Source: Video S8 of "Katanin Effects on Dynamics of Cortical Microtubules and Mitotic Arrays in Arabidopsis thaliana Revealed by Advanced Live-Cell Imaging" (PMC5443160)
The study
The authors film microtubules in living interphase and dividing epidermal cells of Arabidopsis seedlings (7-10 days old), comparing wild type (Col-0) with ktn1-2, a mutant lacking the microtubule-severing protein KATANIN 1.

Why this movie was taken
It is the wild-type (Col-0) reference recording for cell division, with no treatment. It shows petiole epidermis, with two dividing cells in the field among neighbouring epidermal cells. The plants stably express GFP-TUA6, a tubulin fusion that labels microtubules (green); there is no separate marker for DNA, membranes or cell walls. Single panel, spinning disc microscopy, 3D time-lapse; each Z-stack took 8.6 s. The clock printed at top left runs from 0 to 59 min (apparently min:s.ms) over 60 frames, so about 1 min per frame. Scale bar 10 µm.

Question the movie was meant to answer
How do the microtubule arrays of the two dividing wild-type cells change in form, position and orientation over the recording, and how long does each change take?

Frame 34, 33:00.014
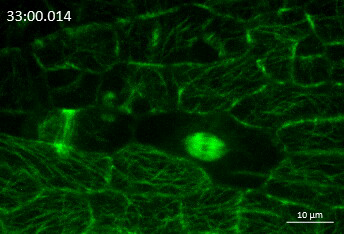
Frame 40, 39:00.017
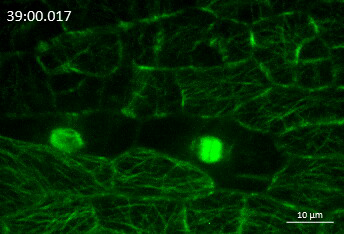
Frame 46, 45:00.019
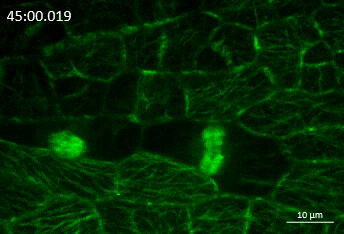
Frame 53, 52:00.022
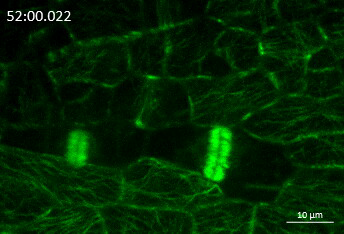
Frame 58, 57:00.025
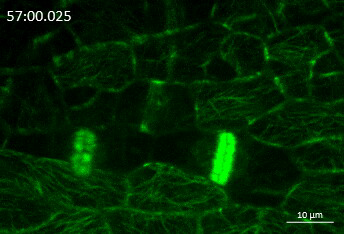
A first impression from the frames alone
The third cell's new preprophase band may start with two wall footings straddling a junction, then keep one. Seen: around 37-43 min, tubulin condenses on this cell's lower wall at a strong spot about 2 µm to one side of the end wall between the dividing cells. A weaker spot lies roughly 4 µm to the other side. The weaker one fades by about 47-48 min, while the stronger one stays as the foot of the band. Established: plant divisions usually avoid four-way junctions, and preprophase bands near an existing junction have been reported to shift or split. Inference: the cell may be testing two sites either side of the junction and resolving to one. Live competition of this kind would be worth documenting, and KATANIN could prune the losing site. Caution: the weaker spot could belong to the cortex of the central cell across the same wall.

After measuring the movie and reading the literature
Band narrows beside a junction; no contest shown
In one cell, two bright microtubule patches flank a wall junction from the first frame, before a division band is visible, and one is lost while the whole array narrows, so ordinary narrowing explains it better than a contest between two division sites.

Three tests that would decide this could not be run: separating the two cortices in a z-stack, marking the division site, and watching a second wild-type cell build its band at a junction. Everything below rests on one cell.

The third cell lies above the end wall between the two dividing cells. The first reader saw two tubulin spots on its lower wall, one either side of that junction, and suggested that the cell tries two division sites and keeps one.

Both spots are real. Following the junction through the drift, the left patch sits 1-3.5 µm away and the right 3-6 µm, with a dim gap between. The left becomes the foot of the band and the right is lost. This survives random shifts of the hand-placed junction.

The timing was misread. Both patches are present at similar brightness in frame 1, over an interphase-like meshwork, and the band is visible only from about frame 31. The right patch is lost around frames 50-55, not 47-48. Its early decline is not special, because a wall stretch outside the cell dims too; its later loss, from about 64 to 27, is.

The opposite wall has no such split, yet its tubulin peak narrows from 7.9 to 2.6 µm and the stretch facing the right patch falls from 110 to about 60, more than the wall beyond the cell. The face right of the band clears as well. That is how a band narrows. The two patches do not trade intensity.

Some measurements weaken this reading. The top wall is shared with cells above, whose microtubules may add to its early width. The right patch holds steady in frames 36-45 while the opposite wall is already falling, and their frame-to-frame changes do not match. A short-lived side-branch is therefore possible. The junction gap is common but not general: 4 of 7 other junctions dim. The owner of the right patch is not settled, although strands rising into the third cell favour it.

Figure 9a of the source paper shows this cell with two feet and later one, without comment. The paper reports that wild-type bands start near 7 µm and narrow within an hour. True double bands are known in NPA-treated tobacco cells. In Video S4 a wild-type band sits beside a junction with a single foot, but was filmed after assembly.

Ordinary narrowing beside a junction is the likeliest account. A contest between sites is not supported, though a slow one is not excluded, and KATANIN's role is untested.

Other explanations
(a) Two competing sites with one pruned, about 0.08. For: two flanking patches, thin strands over the weaker in 39-41, one survives, and a plateau before loss. Against: both precede the band; no reciprocity over frames 26-60 (level rho -0.14, p 0.42; changes +0.41, p 0.017; under junction jitter median -0.08, range -0.28 to 0.20, and 0.39). Positive frame-to-frame correlation may come from focus or brightness shared by both. A slow one-sided contest is not excluded by this test.
(b) The right patch is in the central cell's cortex, about 0.10. The two cortices cannot be resolved. Against: that cell is dark and dividing, and strands enter the third cell.
(c) Focus, tilt or bleaching, about 0.07. Against: neighbour face and left patch are stable. For: the control wall also dims early, so it may contribute to the early decline.
(d) KATANIN pruning: untestable in this movie.

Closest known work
Nearest: PMC5443160 (opened): Col-0 bands narrow from about 7 µm within an hour; same process. Left as new: only that, in one cell, the narrowing array is dim at a neighbour's junction and ends on one side of it.
PMC1087477 (opened, passages): two separate PPBs in NPA-treated tobacco BY-2 cells, with the cell plate attached at sites of both; a true double band, drug-induced, no neighbour wall.
PMC4410512 (opened, passages): narrowing delayed in clasp. PMC4813286 (opened, passages): PPB foci absent in ton1a. PMC4190993 (opened): no passage on junction avoidance matched. PMC13539979 (opened): no keyword match.
Four-way-junction avoidance (Flanders et al. 1990) is recalled, searched for and not returned: a lead only.

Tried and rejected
Reciprocal exchange between patches: not found, before or after junction jitter. Whole-field bleaching as the cause of the late loss: rejected by neighbour face and control wall. My own claim that the right patch's early decline marks clearing of this cell: withdrawn, because a control wall declines too. A specially bare junction: weakened (4 of 7 others dim, 3 do not; focal ratio 0.55 is the lowest). Exact synchrony with the opposite wall: withdrawn, schedules overlap but differ. Double footing elsewhere: none in S4 or S5, by eye.

